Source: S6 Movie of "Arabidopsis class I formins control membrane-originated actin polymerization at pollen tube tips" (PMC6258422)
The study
The authors ask what two Arabidopsis formins, AtFH3 and AtFH5 (proteins that can start new actin filaments), do in pollen tubes. They use insertion mutants, actin staining, live imaging of actin and vesicles, and GFP-tagged formins.

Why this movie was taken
It is part of the work to find where each formin sits in the cell and how it behaves over time; a companion movie shows AtFH3-eGFP. One living pollen tube is filmed in a single panel. It carries AtFH5 fused to eGFP (green), driven by AtFH5's own promoter, in the fh5-2 mutant, which lacks normal AtFH5. Green brightness reports where the tagged protein is and how much there is; there is no second marker for membranes or actin. It is fluorescence imaging, apparently confocal; the optical plane is not stated for this movie. There are 100 frames, one every 3 s, with a printed clock from 0 to 297 s. Scale bar 10 µm.

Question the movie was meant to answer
Where is AtFH5-eGFP in the pollen tube, and does its distribution change over time?

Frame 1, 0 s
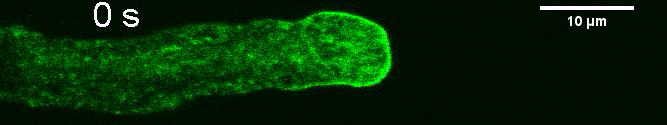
A pollen tube is a single cell that elongates only at its tip, where secretory vesicles fuse and deliver membrane and wall material. Actin cables along the shank carry organelles and vesicles forward, while finer, short-lived filaments at the apex help direct and recycle vesicles. AtFH5 is a class I formin: its type typically has a membrane-spanning segment, and its FH1 and FH2 domains use profilin-bound actin to start and elongate filaments. Its location therefore suggests where filaments could be started from membranes, although actin itself is not labelled here. Because the fusion runs from AtFH5's own promoter in fh5-2, it should approximate the normal pattern without competition from normal AtFH5.

At 0 s, AtFH5-eGFP is already polarized. It forms a nearly continuous line along the plasma membrane of the dome and its near flanks, fading within roughly 10 µm behind the tip. The apical cytoplasm is also rich in grainy signal, probably AtFH5 on vesicles being delivered or retrieved, while the shank holds dimmer, scattered puncta and little distinct edge. The apex is slightly bulbous, perhaps from slowed or altered growth, but one frame cannot show whether it is growing. The medium ahead is empty, so any advance will be easy to see.

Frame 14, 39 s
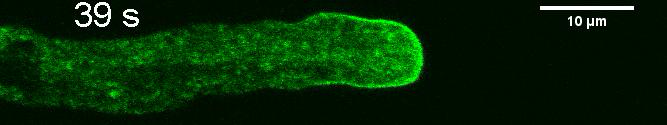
The tube is growing, and AtFH5 stays concentrated on the plasma membrane of the advancing dome. The tip gains about 3.4 µm in 39 s, a fairly steady 5 µm/min. The shoulder behind it stays in place, so expansion is confined to the apex, and the new stretch is slightly narrower and straighter. The bulge therefore probably records an earlier, wider phase of growth.

Because tip growth continually adds new surface, an unbroken AtFH5 line at the dome implies that the protein is replenished there, probably by vesicle fusion. The membrane line at the shoulder dims by about a quarter as the tip moves on, but the cytoplasm beneath it dims by the same proportion, as the signal-rich apical pool advances and the whole tube fades a little. The membrane is thus not yet losing AtFH5 faster than its surroundings, and no retrieval can be inferred from this interval. Grainy signal still fills the apical cytoplasm and reshuffles between frames, as expected of a mobile vesicle pool. A formin kept here could keep starting filaments beside the growing membrane, but that remains an inference without labelled actin.

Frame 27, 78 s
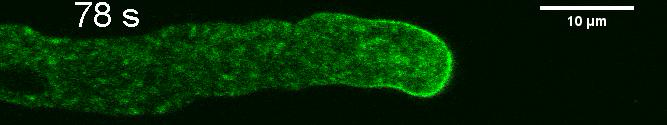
The tube is still growing, but its apex is now turning: the dome swells toward one flank, the lower one, by about 1 µm, leaving a shallow waist behind it. The tip gains about 3.3 µm along the original axis, advancing at roughly 6 µm/min until about 57 s and then slowing to 4 or 5 µm/min. Some of that slowing reflects the change in direction rather than less expansion.

AtFH5 remains a continuous line around the reshaped dome, including the bulging flank, so newly expanded membrane carries the protein as soon as it forms, which fits delivery by vesicle fusion there. The older shoulder now loses its line relative to the cytoplasm beneath it, so AtFH5 is probably being retrieved or diluted on membrane the tip has left behind. A shift in the site of secretion or local wall softening could cause the turn; the movie cannot say whether AtFH5 steers it or merely follows.

Inside the apex, grainy AtFH5 keeps reaching the front membrane. By about 72 s it is somewhat richer beneath the lower front than beneath the upper one, after the lower swelling had already begun, so this part of the pool seems to follow the turn rather than start it.

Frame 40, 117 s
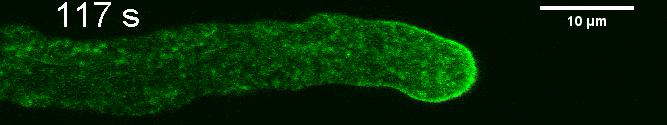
The tube keeps growing along its tilted axis. The tip advances about 2.7 µm (roughly 4 µm/min), more slowly after 105 s, and the foremost point shifts about 1 µm toward the lower flank. The upper flank lengthens into an oblique slope while the waist stays put, so the turn is being built by uneven expansion at the apex rather than by bending of older wall.

AtFH5 remains continuous around the dome and extends along the newly formed upper flank, weakening toward the shoulder. Its strength at the front varies by only about a tenth, too irregularly to call an oscillation. In the cytoplasm the grainy signal gathers close behind the front membrane after about 96 s, and from about 81 to 108 s it is richer under the lower flank, the side toward which the tube is turning. Vesicles are probably being sent there or retrieved from there. Because the turn began earlier, this asymmetry follows it and gives no sign of steering it.

In the shank, an AtFH5-free space, probably a vacuole lobe or large organelle, shrinks rearward and disappears by 105 s, which fits cytoplasmic streaming or movement out of focus.

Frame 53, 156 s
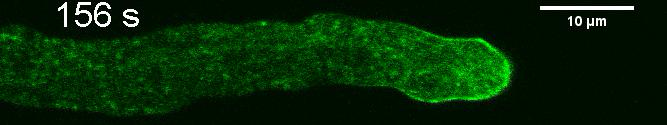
The tube has sped up and stopped drifting toward its lower flank. The tip creeps forward until about 120 s, then advances at roughly 6 µm/min, gaining about 3.7 µm in all. The dome flattens by 138 s, then its centre pushes out from a narrower zone, leaving an angular upper shoulder and the earlier lower bulge behind. The bulge stays in place, so this is a new expansion site at the apex, probably from refocused secretion or local wall yielding.

AtFH5 stays on the plasma membrane of the new dome, which fits continued delivery there. It also persists on the bulge, now about 8 µm behind the tip, where its line is still nearly twice as strong as the cytoplasm beneath, so its presence alone does not mark active expansion. Retrieval from older membrane must lag behind growth.

Around 138–141 s the grainy signal thins just behind the front membrane, then refills by 150 s, again suggesting a mobile vesicle pool rather than a lasting clear zone.

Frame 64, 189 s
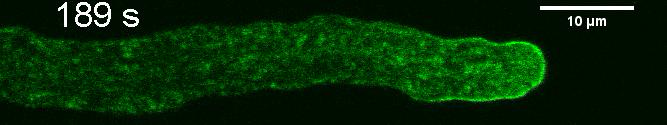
The tube keeps growing at close to the faster pace reached before 156 s, gaining about 3.7 µm in 33 s (6 to 7 µm/min), but its expansion now favours the upper flank. The upper front of the dome pushes out from 168 s and rounds up by 183 s, turning the earlier oblique slope into a shallow waist behind it. The foremost point shifts roughly half a micrometre that way, partly reversing the earlier turn. Because the old shoulder and lower bulge stay in place, the likely cause is again a shift in secretion or wall yielding within the apex.

AtFH5 covers the reshaped dome as a continuous line, including the newly expanded upper front. This fits continued delivery, although no clear AtFH5 enrichment precedes the turn, so the movie does not show it steering growth. The upper shoulder dims, while the lower bulge keeps its line 10 µm or more behind the tip, so loss from older membrane is slow and uneven. The grainy internal pool reshuffles without settling into a stable pattern.

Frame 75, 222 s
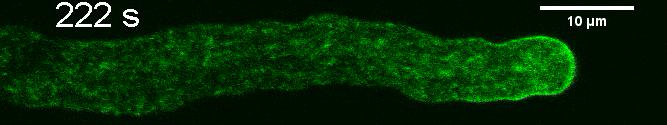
The tube keeps growing, with the tip gaining about 3.2 µm in 33 s (close to 6 µm/min) without an obvious pause. Expansion still favours the upper flank, which swells outward by about 0.7 µm. The oblique lower front seen at 189 s rounds up by about 216 s and leaves a shallow waist behind it. The dome is now fuller and more symmetric, while the older bulge stays fixed, so the new shape is again built within the apex, probably by a broadened or shifted zone of secretion and wall yielding.

AtFH5 remains continuous around this enlarging dome, strongest at the front and thinner along both flanks, which fits replenishment as new surface is added. The old lower bulge, well lined at 189 s, has become faint by 222 s, especially at its rear. This supports delayed retrieval or dilution on older membrane, though a focus change could contribute. Grainy AtFH5 in the apex stays mobile, with no lasting clear zone.

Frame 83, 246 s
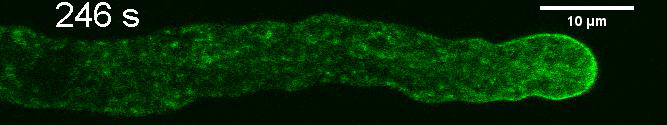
The tube keeps growing steadily, its tip gaining about 2.3 µm in 24 s (just under 6 µm/min), and expansion now spreads onto the lower flank of the dome. That flank swells from about 231 s and leaves a second shallow waist behind it, opposite the upper one. The dome widens by roughly 0.6 µm while the older shank outline stays fixed, so wall is probably yielding over a broader apical zone than during the narrow push seen before 156 s.

AtFH5 stays continuous around the larger dome, as expected if delivery keeps pace with new membrane. By 246 s its line is strongest at the foremost point and has thinned on the upper front, so that the two flanks, with the upper one stronger at 234 s, are now about equal. This small change appears only after the lower swelling starts, so it gives no sign that AtFH5 leads the turn.

The old lower bulge keeps losing its line. Its edge is broken into patches around 231–234 s and is no brighter than at 222 s, so loss from older membrane continues, unevenly, well behind the tip.

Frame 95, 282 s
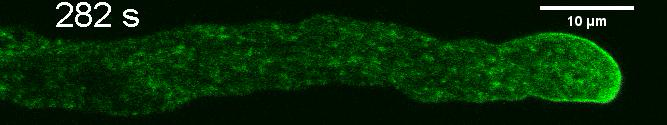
The tube is turning toward its lower flank again after a brief slowdown. The tip advances quickly until about 252 s, slows to roughly 2 µm/min between 258 and 267 s as the dome becomes blunt, then recovers to about 5 µm/min, gaining about 2.6 µm in all. From 270 s the lower front pushes out while the upper front becomes an oblique slope, moving the foremost point about 1 µm. Both older waists stay put, so uneven wall yielding and secretion within the apex are again the likely cause.

AtFH5 still lines the dome, and its line thickens at the front and lower front around the slowdown. From about 270 s, grainy AtFH5 also accumulates beneath the lower front membrane, probably as vesicles directed there or retrieved from it. The membrane bias toward the lower front is only a few per cent and develops together with the lower expansion. A bias of the same size lay on the lower side around 162 s, just before growth favoured the upper flank, so a bias in AtFH5 does not consistently predict which way the tube turns.

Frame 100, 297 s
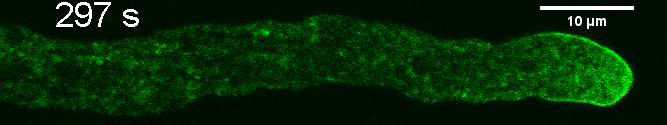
The tube keeps growing, but the lower-flank turn runs out and expansion recentres on the foremost point. The tip gains about 1.3 µm in 15 s (roughly 5 µm/min). The lower flank swells outward by only 0.3 µm, nearly all of it by 288 s, then holds its position while the front advances. This leaves a small lower bump and a more tapered dome, probably because secretion or wall yielding has narrowed toward the centre.

AtFH5 still lines the whole dome. Its grainy accumulation under the lower front breaks up and re-forms variably, and by 297 s the signal is strongest around the foremost point, so the lower-front bias is as short-lived as the turn.

Over the whole movie the tube grew about 26 µm while AtFH5 stayed on the plasma membrane of each new apex and faded unevenly behind it. Continual delivery and slower loss from older membrane would explain this, but neither was seen directly, nor was actin.

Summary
A pollen tube grows by adding vesicle membrane and wall material at its tip. Formins such as AtFH5 can start actin filaments, and membrane-bound AtFH5 could do so beside the site of growth. At 0 s AtFH5-eGFP already lines the plasma membrane of the dome, with grainy signal, probably vesicles, filling the apex. By 297 s the tip has grown about 26 µm (averaging near 5 µm/min), with brief slowdowns around 105–120 s and 258–267 s. The apex veers toward the lower flank by 78 s, pushes out from a narrower zone by 156 s, favours the upper flank by 189 s, broadens by 246 s and turns lower again from 270 s. Each phase leaves a bulge or waist fixed in the older wall, so shape is set at the apex. AtFH5 lines every new dome and fades behind it over a nearly constant distance. Delivery by vesicle fusion, balanced by slower retrieval or dilution, would explain this, but neither was resolved; in other work AtFH5 is taken up by endocytosis behind the apex (PMC9232206).

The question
AtFH5-eGFP is concentrated on the plasma membrane of the apical dome and its near flanks, with grainy signal, probably vesicles, in the apical cytoplasm and dimmer puncta along the shank. This zone travels with the tip almost unchanged. Throughout the movie the membrane line is roughly 1.5 to 2 times as strong as the cytoplasm beneath it at 5–9 µm behind the tip, and is nearly lost by about 16 µm. A given patch of membrane therefore keeps a distinct line for about 2 to 3 min. The companion AtFH3-eGFP tube keeps a clear membrane line along its shank, so the fading is a property of AtFH5 rather than of imaging older membrane; the same contrast is reported elsewhere (PMC9232206). Overall signal in the shank falls by nearly half, probably largely by bleaching, while the dome dims much less, as fresh delivery would predict. Differences between the flanks of the dome are small and irregular. The movie answers clearly for apical localization and its persistence, but only partly for dynamics: without membrane or actin markers, it cannot identify the puncta, show exchange or reveal filament initiation.

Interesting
1. The tube repeatedly changes its direction and width of expansion, leaving bulges and waists. This could reflect a wandering secretion site, incomplete rescue of fh5-2 or ordinary variation in culture. The companion AtFH3-eGFP tube has similar bulges and waists, and another fluorescent AtFH5 fusion restored fh5-2 germination (PMC9232206), so ordinary variation is at least as likely. The shape changes are certain, the cause is not. Compare many wild-type, fh5-2 and rescued tubes, with secretion and wall markers.

2. AtFH5 outlasts expansion: membrane 10 µm behind the tip has stopped visibly expanding but still carries a distinct line, and the length of this zone hardly changes as growth speeds up, slows or turns. Around 189 s the lower bulge holds its line better than the upper flank opposite, so loss may also be locally uneven. I am confident of the constant zone, less so of the side difference, since focus could contribute. Photoconvert AtFH5 at the dome, add a general membrane marker, and block endocytosis.

3. The grainy cytoplasmic signal, more than the membrane line, leans toward the side of a turn: it is richer under the lower flank around 81–108 s and from about 270 s, in the first case after the swelling had begun. It also leans lower around 153–165 s, just before the upper flank is favoured. It may follow secretion that has already shifted, and the movie gives no consistent sign that AtFH5 leads a turn. Confidence is low from a few turns in one tube. Cross-correlate AtFH5 bias with turning in many tubes, image actin together, and perturb AtFH5 locally.

